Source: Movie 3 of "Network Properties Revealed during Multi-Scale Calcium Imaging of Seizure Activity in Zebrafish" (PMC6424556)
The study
The authors combine fast spinning-disk confocal calcium imaging with local field potential recording in awake larval zebrafish (5–6 days post-fertilization), paralysed with pancuronium and embedded in agarose. They compare untreated larvae with larvae bathed in pentylenetetrazole (PTZ, a GABA-A receptor antagonist) or 4-aminopyridine (4-AP, a potassium channel blocker).

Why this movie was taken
It is the PTZ example (10 mM in the bath) of three whole-brain movies; the others show control and 4-AP fish. Larvae are Tg(neurod1:GCaMP6f) in the nacre background; neurons express the calcium sensor GCaMP6f, shown in greyscale, brighter when calcium rises. One panel, 5× objective, one confocal plane chosen to include forebrain, optic tectum, cerebellum and hindbrain; regions are not labelled. Imaging began at least 40 min after drug application. Recordings were acquired at 20–30 Hz in 5-min epochs; the movie plays at 5× speed. No clock or scale bar is visible in the first and last frames.

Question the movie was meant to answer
How does the calcium signal change across the brain over time under PTZ, where, and how do regions relate to one another?

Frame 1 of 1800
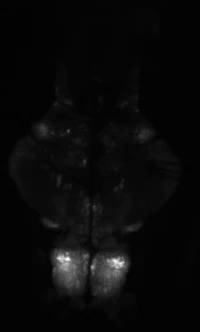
The larval brain is a chain of paired regions. The telencephalon, probably the two bright lobes here, lies ahead of the broad optic tectum, followed by the cerebellum and the hindbrain, which tapers away between two faint lateral bands. I infer these identities from shape alone. Normally, glutamatergic neurons excite one another within and between regions, while GABA opens chloride channels that keep this excitation brief and local. PTZ blocks GABA-A receptors, so recurrent excitation can recruit whole populations. When neurons fire, calcium enters through voltage-gated channels and glutamate receptors, and GCaMP6f brightens; it reports spiking indirectly and decays more slowly than the spikes. Because pancuronium blocks the neuromuscular junction, seizures can occur without movement. The experiment asks where discharges arise, and whether regions join in together or in sequence.

PTZ has already acted for at least 40 minutes, yet no brain-wide discharge is evident at this moment. The tectum is mostly dim, with scattered small foci near the midline, and paired lateral patches, probably cerebellar, glow modestly. The telencephalon is brightest on both sides, especially at its tectal end. That could reflect ongoing activity or simply denser neurod1-driven sensor expression; one frame cannot separate these, so this is provisionally an interictal state.

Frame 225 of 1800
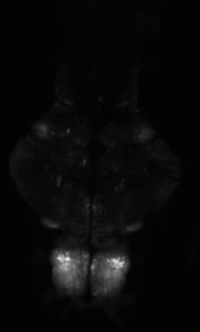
The network stays interictal, with no region firing as a whole population, but the tectum already produces brief local events. If the movie spans 5 min, a forebrain-side patch in one tectal lobe rises to nearly three times its resting GCaMP6f level at about 15 s and falls back within some 10 s. Two weaker patches follow near 29 and 35 s in the other lobe, which holds a thin shadow that is probably the recording pipette. They are diffuse, so they probably report synchronous calcium entry in tectal neuropil, and neither the facing lobe nor the hindbrain follows. PTZ probably lowers the threshold for runaway excitation, while intrinsic potassium currents, synaptic depression and any remaining inhibition keep each event local. In other PTZ-treated larvae the tectum also shows the largest changes before a generalized seizure (PMC6707163).

The telencephalic lobes keep the same bright clusters at their tectal end. These brighten slightly on both sides near 10 s, then sink a little below their starting level. A mostly stable level favours dense sensor expression or a steady calcium baseline, with modest ongoing activity on top. The presumed cerebellum and hindbrain hold nearly the same level, which gives a baseline for judging later recruitment.

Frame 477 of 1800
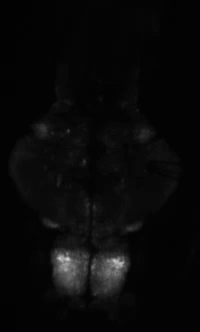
The brain remains interictal, but two kinds of event now appear: a pulse shared by both telencephalic lobes, and further local patches in the tectum. Near 39 s, if the movie spans 5 min, the diffuse tissue of both telencephalic lobes gains about 13% in GCaMP6f signal within 2 s, then decays over some 8 s. It begins a few seconds after the last patch in the tectal lobe with the pipette shadow, while that patch is fading. A tectal trigger is possible, but one pairing cannot show it.

Later, that same tectal lobe discharges at its outer, forebrain-side part (about 56 s) and then closer to the midline (about 62 s), where the signal nearly triples; the telencephalon does not answer this time. Near 72 s the opposite lobe's outer, forebrain-side part roughly doubles, with a weak rise on the other side, and by the end both are dim again.

Their softness and lateral position suggest synchronous calcium entry into tectal neuropil, where dendrites and axons mingle, rather than a few isolated somata. The patches are mostly one-sided, so the lobes are not discharging together. Small tectal assemblies can be active without drugs, but the untreated companion larva shows no patches this large, so PTZ probably enlarges them.

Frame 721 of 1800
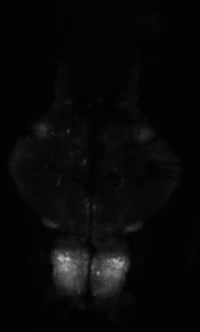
One small spot in the telencephalon slowly gains calcium, and midway the two telencephalic lobes pulse together while the tectum discharges locally. The spot, about the size of one soma or a tight group of cells, lies in the medial part of one lobe, away from the persistent bright clusters. Near background at first, it climbs over about 40 s, if the movie spans 5 min, to roughly 1.7 times its surroundings. That is far slower than a GCaMP6f response to a spike burst and probably reflects increasingly sustained firing, with calcium entering faster than pumps remove it. A stressed cell losing calcium control could look the same, and focal drift is possible, although nearby cells keep their pattern.

At about 101 s a patch appears at the outer, forebrain-side margin of one tectal lobe. One to two seconds later the diffuse tissue of both telencephalic lobes rises by about 15%, and a patch lights up in the opposite tectal lobe; all fade within some 10 s. The tight timing suggests that tectum and telencephalon can share brief events, through mutual connections or a common drive. The cerebellum and hindbrain do not follow, so this is still short of a brain-wide discharge.

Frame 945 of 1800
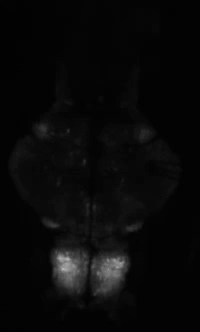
The interictal network produces another event shared by the telencephalic lobes, followed by growing local activity in one of them. Near 135 s, if the movie spans 5 min, a patch appears in one tectal lobe; about 4 s later both telencephalic lobes gain roughly 13–18% together. As with the previous event, the tectal patch comes first, which fits a common or tectal drive, although other tectal patches have come and gone without a telencephalic response.

The lobes then dim one after the other, but this is probably not a pause in firing: the same 30% loss affects bright clusters and dim tissue alike and passes across both lobes and the gap between them in about 6 s, as expected if something drifted through the light path. After it has passed, a focus in the middle of one lobe brightens and broadens, and the diffuse tissue of both lobes rises slightly, probably as a local assembly becomes more active.

The single spot in the other lobe loses nearly half of its contrast over about half a minute, beginning before the shadow. That favours waning firing over irreversible calcium overload. At the end a faint, diffuse patch appears in the forebrain-side part of one tectal lobe; cerebellum and hindbrain stay quiet.

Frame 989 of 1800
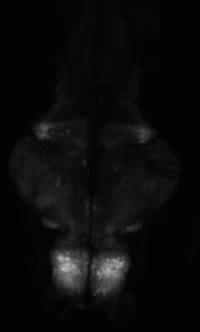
The network leaves the interictal state as activity that begins in one tectal lobe is followed by recruitment across the whole brain. GCaMP6f first rises weakly at the outer margin of the lobe without the pipette shadow, about 3.5 s before the wider onset if the movie spans 5 min, and a second patch then appears farther toward the forebrain. That patch doubles within about a second, suggesting slow spread or stepwise recruitment in tectal neuropil. Then, within about a second, much of that lobe, parts of the opposite lobe, both sides of the cerebellum, the hindbrain and both telencephalic lobes gain calcium. The telencephalic gain, about 10% in the diffuse tissue, is easily missed against its bright baseline.

The cerebellar rise extends from the lateral patches toward the midline as bands. These are probably granule-cell parallel fibres, which strengthens the cerebellar identification. With GABA-A inhibition blocked, tectal output may have crossed a threshold and engaged commissural, hindbrain and forebrain pathways, although an unseen region could have driven them all. The earlier tectal patches stayed local or were shared only with the telencephalon; this is the first to reach cerebellum and hindbrain. It looks like discharge onset; whether it becomes a full seizure remains open.

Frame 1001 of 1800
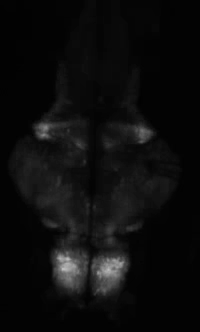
The discharge begun in the tectum is being sustained and deepened, most clearly in the cerebellum and hindbrain. Over about 2 s, if the movie spans 5 min, the lateral cerebellar patches brighten by a further third or more on both sides. Paired oblique strips beside the midline, where cerebellum meets tectum, climb from barely visible to distinct, and the lateral hindbrain bands strengthen. Because GCaMP6f responds to a spike burst within a fraction of a second, this gradual climb probably reflects repeated firing or newly recruited cells rather than one synchronous volley.

Both tectal lobes remain diffusely raised, with further gains toward their medial side, and small paired areas between tectum and telencephalon, possibly habenula or pretectum, also brighten. The near-symmetrical gains fit commissural coupling or a shared midline drive; these frames cannot distinguish them. The telencephalon's diffuse rise has levelled off on both sides, while cells along the medial, tectal edge of one lobe keep gaining. The forebrain is therefore part of the discharge, but its fractional response is small, perhaps because its pathways are weakly coupled or because a high baseline dilutes the change.

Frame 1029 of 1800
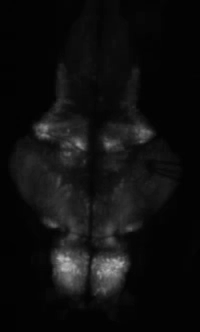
The discharge now spreads into medial populations around the cerebellum-tectum border rather than simply intensifying where it began. Over about 5 s, if the movie spans 5 min, the oblique strips beside the midline roughly double on both sides. As they climb, a new patch with a bright core appears just on their tectal side in one half of the brain, and strengthens to the end; its counterpart across the midline follows more faintly. These could be medial granule-cell groups, including the valvula, or adjacent midbrain neurons; shape alone cannot decide.

The delayed, stepwise gain suggests recruitment through local excitatory connections as firing accumulates, although slow calcium build-up in cells already firing could contribute. The asymmetry means coupling across the midline does not recruit both sides equally. The hindbrain's lateral bands and the medial part of both tectal lobes also strengthen clearly, and the crescents at the tectum's forebrain-side margin begin to rise. The lateral cerebellar patches change little, perhaps nearing a plateau. In the telencephalon the diffuse rise is already easing, while the medial edge of one lobe and, more weakly, the bright clusters keep gaining, so the forebrain response is passing from a brief shared pulse to a slow local build-up.

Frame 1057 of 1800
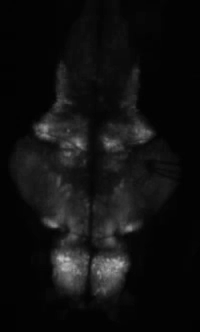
The discharge builds most strongly at the forebrain end of the midbrain while parts of the cerebellum level off. Over about 5 s, if the movie spans 5 min, GCaMP6f rises by about half in paired crescents at the tectum's forebrain-side margin, probably pretectum or neighbouring thalamus, and gains clearly in the tissue medial to them. The hindbrain's lateral bands also strengthen by more than a third. The medial cerebellar strip on one side holds while its partner and the tectal-side patch still gain slightly. The lateral tectum and the lateral cerebellar patches stay nearly level.

A plateau in calcium probably means that entry through continued firing is now roughly balanced by pumps; synaptic depression could contribute. Since other regions still gain, the discharge is redistributing rather than ending. The near-symmetrical crescents suggest shared or reciprocally coupled drive, perhaps from tectal connections. In the telencephalon the diffuse tissue keeps easing back while the medial edge of one lobe continues its slow rise, so the brief forebrain-wide response is ending as a smaller group of cells becomes more active.

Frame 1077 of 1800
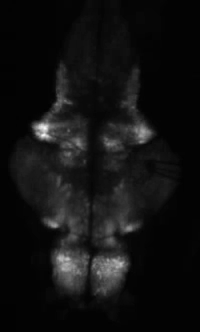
The discharge intensifies again in the lateral cerebellum, while most of the midbrain and medial cerebellum hold. Over about 3 s, if the movie spans 5 min, GCaMP6f climbs slowly in one lateral patch, then faster, nearly doubling by the end. The opposite patch gains later and less. These patches are probably the eminentia granulares, the lateral lobes of the cerebellum where neurod1-expressing granule cells remain at the surface (PMC11997739), and a faint streak extending from the stronger one toward the midline fits calcium entry into their parallel fibres. The hindbrain's lateral bands also brighten by about a third, so shared excitatory input, perhaps from hindbrain mossy fibres, is plausible.

This second rise follows a level period of some 8 s, so the pause reflected a balance of firing and clearance, not a saturated sensor. The medial strips hold, so neighbouring cerebellar populations are no longer rising together. The crescents at the tectum's forebrain-side margin gain only slightly. The telencephalon does not share this surge: its diffuse tissue stays near level, and only the cells along one lobe's medial edge continue the slow climb they began at onset.

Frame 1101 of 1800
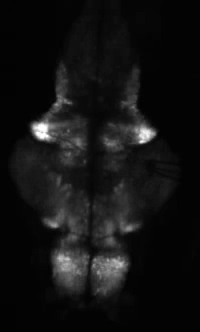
The discharge is concentrating in the lateral cerebellum, where both presumed eminentiae granulares keep accumulating calcium while much of the recruited network stops gaining. Over about 4 s, if the movie spans 5 min, the patch that lagged earlier, following its partner by a little over a second, climbs steadily and nearly catches up; the core of the leading one now approaches the top of the display range, so a further rise there could be hidden. The delayed but converging gains fit shared or reciprocally coupled drive, with one side reaching strong firing sooner. The lateral hindbrain bands still rise by about a tenth, so this part of the network remains engaged with the granule cells.

Meanwhile the medial strips fade slowly and their tectal-side patch holds, showing that neighbouring populations have diverged. The medial cells are probably firing less, through synaptic depression or calcium-activated potassium currents, whereas the lateral granule cells still receive or generate strong excitation. The forebrain-side crescents hold. In the telencephalon the medial edge of one lobe and the tectal-end clusters gain a few per cent more while the diffuse tissue eases, so the forebrain follows its own slow course.

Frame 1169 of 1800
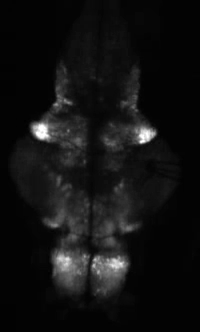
The slow build-up in the telencephalon now becomes conspicuous, while most of the midbrain and medial cerebellum quiets. Over about 11 s, if the movie spans 5 min, GCaMP6f climbs by some 13–18% in the telencephalic clusters at their tectal end, passing their level at the start of the movie, and by about a quarter in cells along the medial edge of one lobe, which have roughly doubled since onset. The diffuse tissue of each lobe does not follow, so this is local engagement, not a whole-telencephalon seizure. In other PTZ-treated larvae the telencephalon is also recruited later than most regions (PMC6707163).

The slow climb suggests weak, probably polysynaptic drive accumulating in recurrent forebrain circuits, or calcium that builds up faster than these cells can clear it; independent telencephalic activity is possible, but the rise dates from the discharge's onset.

The medial cerebellar strips, the forebrain-side crescents and the lateral tectum fade, probably as firing wanes and pumps clear calcium. Both presumed eminentiae granulares peak about 4–5 s into this period, near the display limit on the brighter side, and then begin a slow decline; the hindbrain bands peak at about the same time.

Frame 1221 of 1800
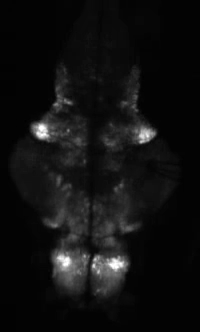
The discharge is subsiding in the hindbrain and cerebellum while its late forebrain component strengthens. Over about 9 s, if the movie spans 5 min, the telencephalic clusters at their tectal end keep gaining calcium on both sides, mostly in the second half, and each condenses around a bright core. The rest of each lobe stays flat or dims slightly, so the activity is concentrating within local assemblies rather than spreading through the telencephalon.

Meanwhile, both presumed eminentiae granulares begin to lose calcium, and structure within their bright cores becomes easier to see. The medial cerebellar strips and lateral hindbrain bands also fade modestly. This decline is far slower than GCaMP6f decay after firing stops, so granule cells are probably firing less, through synaptic depression or potassium currents, rather than falling silent.

These opposite trends argue against bleaching or an illumination change. They also suggest that the telencephalic clusters now sustain themselves through recurrent excitation, although delayed input from elsewhere remains possible.

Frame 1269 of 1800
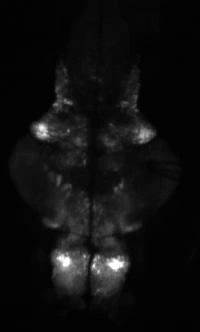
The wider discharge continues to wane, leaving the telencephalic clusters as its most persistent component. Over about 8 s, if the movie spans 5 min, both presumed eminentiae granulares lose GCaMP6f signal gradually, without an abrupt stop, and one falls further than the other. Granule-cell firing is therefore probably tapering independently on each side, rather than being switched off by one shared signal.

The medial cerebellum and hindbrain dim modestly, and the patches on the cerebellum's tectal side fade on both sides but remain at about twice their level before the discharge. As the diffuse signal recedes, small foci stay bright in the midbrain and cerebellum. Several of these are two to four times brighter than before the discharge, so dense sensor expression alone cannot explain them: these somata are probably still firing or slow to clear calcium, although a slight focal shift could contribute.

The telencephalic clusters stay near the display limit and gain slightly, while the rest of each lobe holds or dims. Their persistence as hindbrain and cerebellar activity falls favours local recurrent excitation over drive from those regions, although input from outside this plane remains possible.

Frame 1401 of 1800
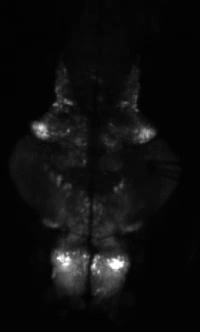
The lateral cerebellum breaks its decline with three renewed bursts while the rest of the discharge keeps running down. If the movie spans 5 min, both presumed eminentiae granulares turn upward together near 217, 223 and 229 s, about every 6 s; each burst rises within 2–3 s and partly decays before the next. The first is stronger in the dimmer patch, the later two in the brighter one. The hindbrain bands rise only slightly with them. Two-sided, regular bursts suggest a shared excitatory drive that repeatedly rebuilds and is then cut short, perhaps by synaptic depression or potassium currents. Quasi-periodic events confined to the lateral cerebellum also occur in other PTZ-treated larvae, between generalized discharges (PMC7140665).

Diffuse GCaMP6f signal meanwhile drains from the medial midbrain, the crescents at the tectum's forebrain-side margin and the medial cerebellum, none of which shows a comparable burst. The small foci there persist as the glow recedes, which fits waning activity in neuropil around cells whose calcium stays raised.

The telencephalic clusters pass their peak and begin to diverge. One core dims and separates into smaller foci, while the other stays near the display limit, where changes could be hidden. The forebrain does not follow the cerebellar rhythm.

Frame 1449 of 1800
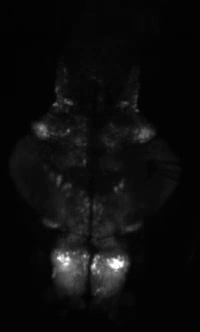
The lateral cerebellum gives up its residual activity without another burst, leaving the telencephalic clusters as the strongest remaining signal. Over about 8 s, if the movie spans 5 min, GCaMP6f falls smoothly in both presumed eminentiae granulares. The brighter one loses more, so the two sides end nearly matched, still at about twice their level before the discharge. Individual foci re-emerge within each patch as the glow recedes. The fall has a time constant near 10 s, much slower than the sensor itself, so granule-cell firing is probably thinning out rather than stopping at once, although slow calcium clearance after a long discharge could also stretch the decline.

The lateral hindbrain bands lose about a third of their signal in the same period, which fits a shared loss of drive in hindbrain and cerebellum; the medial cerebellum dims less.

Both telencephalic clusters slip by only about 5%. Their slow course beside the faster cerebellar decline again favours local drive or slow clearance within the forebrain, and nothing shows it re-igniting other regions.

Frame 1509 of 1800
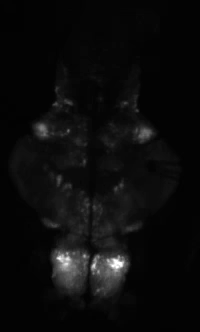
The lateral cerebellum switches from running down to regaining calcium, together with a small patch in one tectal lobe. Over most of this period, about 9 s if the movie spans 5 min, both presumed eminentiae granulares keep fading slowly. In the last second they turn upward, the patch on the side of the pipette shadow first and its partner about half a second later. At the same time a faint diffuse patch rises in the forebrain-side part of the tectal lobe on that same side. The timing fits a shared excitatory input to tectum and cerebellum, or one exciting the other, and these moments cannot separate the alternatives. The granule cells are evidently not simply exhausted or clearing calcium. The rise could be a brief after-discharge or the start of another event.

Medial cerebellum and the lateral hindbrain bands have dimmed and have barely begun to respond, so the rebound is local so far. In the telencephalon, the core that had stayed near the display limit shrinks and breaks into smaller foci. Its firing is probably waning, as the other lobe's did earlier; this decline also makes the telencephalon an unlikely driver of the cerebellar rebound.

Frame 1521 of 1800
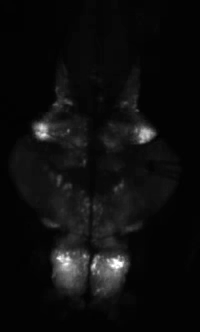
A second discharge is under way, strongest in the cerebellum and hindbrain but reaching tectum and telencephalon as well. Over about 2 s, if the movie spans 5 min, both presumed eminentiae granulares more than double in GCaMP6f signal, and faint streaks reach from them toward the midline, consistent with calcium entering granule-cell parallel fibres. The lateral hindbrain bands, which had barely responded before, now rise diffusely on both sides, and the medial cerebellum gains.

The tectum takes part weakly: the forebrain-side patch on the pipette's side widens, and the opposite lobe joins about a second later, each gaining roughly a quarter to a third over its dim level. The diffuse tissue of both telencephalic lobes then rises together by about 10%, after the granule cells have begun. This joint gain probably reflects repeated bursts under shared excitation, perhaps through hindbrain mossy fibres, although cerebellum, tectum and hindbrain could also be exciting one another. The quiet period before it was evidently long enough for these cells to recover from any depression.

Unlike the first discharge, tectum and lateral cerebellum start almost together, and on the opposite side of the brain, so neither the order nor the starting side is fixed.

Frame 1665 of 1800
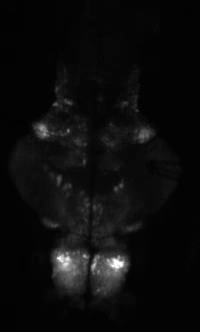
The second discharge peaks early, then subsides with one renewed burst, and remains strongest in the cerebellum and hindbrain. Over about 24 s, if the movie spans 5 min, GCaMP6f rises further in both presumed eminentiae granulares for some 5 s, then fades for about 9 s. Both patches brighten again together for about 2 s, with a weaker gain in the lateral hindbrain bands, before all dim to the end. One granule-cell patch finishes dimmer than the other, and individual foci reappear as the glow recedes.

The bilateral re-brightening suggests intermittent shared excitation, probably through hindbrain mossy fibres, with depression or potassium currents ending each burst. It resembles the bursts that followed the first discharge.

The medial cerebellar strips, the habenula-like areas and both tectal lobes also reach a peak early on, but much lower than in the first discharge, and the forebrain-side crescents scarcely change. Those circuits are probably still less excitable, or the drive is weaker. In the telencephalon the diffuse tissue's brief rise decays within some 10 s while the clusters hold nearly steady, so the forebrain responds to the onset but does not follow the later cerebellar burst.

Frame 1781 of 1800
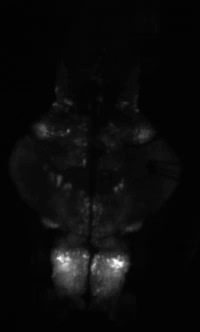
The second discharge runs down, and the network settles back toward an interictal state. Over about 19 s, if the movie spans 5 min, both presumed eminentiae granulares lose GCaMP6f signal smoothly, without another clear burst. The medial cerebellum and lateral hindbrain bands lose their diffuse haze alongside them. The shared timing fits a loss of common excitatory drive, with granule-cell firing thinning out and pumps clearing the remaining calcium; some residual firing is likely, since both patches still glow above their level before the first discharge.

The row of small foci running medially from one patch and those beside the midline in the midbrain fade far less. Several stand at two to three times their brightness before the first discharge, so they are probably cells that took part and have kept raised calcium, through sustained firing or slow clearance; a slight focal shift could add to this.

The telencephalic clusters also dim, but only by about 6–9%, and the tectum is nearly back at its resting level. GABA-A receptors presumably remain blocked, so recovery probably rests on synaptic depression and potassium currents, and further discharges remain possible.

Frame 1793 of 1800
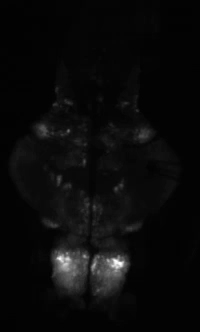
The network holds its settled, interictal-like state, with little change over about 2 s, if the movie spans 5 min. Both presumed eminentiae granulares keep a weak residual glow without a new burst, the tectum and hindbrain stay dim, and the telencephalic clusters remain bright on both sides. The granule-cell patches still sit about 40% above their level before the first discharge, and the medial cerebellar strips 50–80% above, so recovery is incomplete; the remainder probably combines sparse firing and slow calcium clearance. The telencephalic glow cannot be read as discharge alone, since these clusters were already bright before the first event.

Across the movie, PTZ produced two discharges that reached every imaged region within a second or two of onset, but regions then went their own ways: the first began in one tectal lobe, the second almost together in the lateral cerebellum and the other tectal lobe, and the tectum, cerebellum and telencephalic clusters rose and decayed on different schedules. This fits hyperexcitable circuits that are briefly bound together at onset and loosely coupled afterwards, although one plane and no electrical trace here leave the true initiating site open.

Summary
Glutamatergic neurons excite one another within and between regions, and GABA-A inhibition, blocked here by PTZ, normally limits spread. GCaMP6f reports the resulting calcium entry. Times assume 1800 frames span 5 min. For about 160 s the network stayed interictal, but not silent: tectal patches doubled or nearly tripled for several seconds, and the diffuse tissue of both telencephalic lobes pulsed together three times (about 39, 104 and 140 s), each time after a tectal patch. Near 164 s, activity starting in one tectal lobe was followed within about a second by tectal, cerebellar, hindbrain and modest telencephalic gains on both sides. Over the next 20 s the discharge built in medial cerebellar strips and forebrain-side midbrain crescents, then surged in the presumed eminentiae granulares, which peaked near 188 s. During their decline these patches burst together three more times, about every 6 s (217–232 s). A second, weaker discharge began near 251 s, almost together in the lateral cerebellum and the other tectal lobe, re-brightened once near 270 s, and subsided by the end. Ending probably relied on synaptic depression, potassium currents and calcium clearance.

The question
Under PTZ, calcium rose in discrete episodes. Onsets were nearly brain-wide, but size and duration differed: lateral cerebellum rose about sevenfold, medial strips about sixfold, lateral tectum about twofold, and diffuse telencephalon only 11–16%. The telencephalic clusters climbed slowly for about 50 s, beyond their starting level, as other regions faded. Left and right counterparts usually rose together, with lags of up to a second or so; neighbouring regions often diverged. Regions therefore seem bound together at onset and loosely coupled later. The untreated companion larva shows no such discharge or tectal patches, only slow telencephalic fluctuation. One larva per condition, one plane and no electrical trace cannot establish initiation or directed connections.

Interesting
1. Telencephalic clusters and scattered midbrain and cerebellar somata stayed raised long after the discharge, several at two to three times their earlier brightness. They may fire persistently or clear calcium slowly. Confidence is high for the rise, low for its cause; a slight focal shift is possible. Test with patch recordings and a calcium-insensitive reference fluorophore.

2. The lateral granule-cell patches were the strongest part of both discharges and burst rhythmically between them; similar lateral cerebellar events occur in other PTZ-treated larvae (PMC7140665). They may sustain seizures or merely amplify hindbrain input. Confidence is high in their involvement, low in a causal role. Test by optogenetically silencing granule cells, then mossy-fibre inputs.

3. The two discharges began on opposite sides, one with a tectal lead of about 3.5 s, the other with tectum and cerebellum nearly together. Many tectal patches stayed local, so what lets one escape is unknown; in other larvae the tectum changes most before generalized seizures (PMC6707163). Confidence is moderate, from two events. Test with volumetric imaging and field recordings across many events, plus tectal ablation.

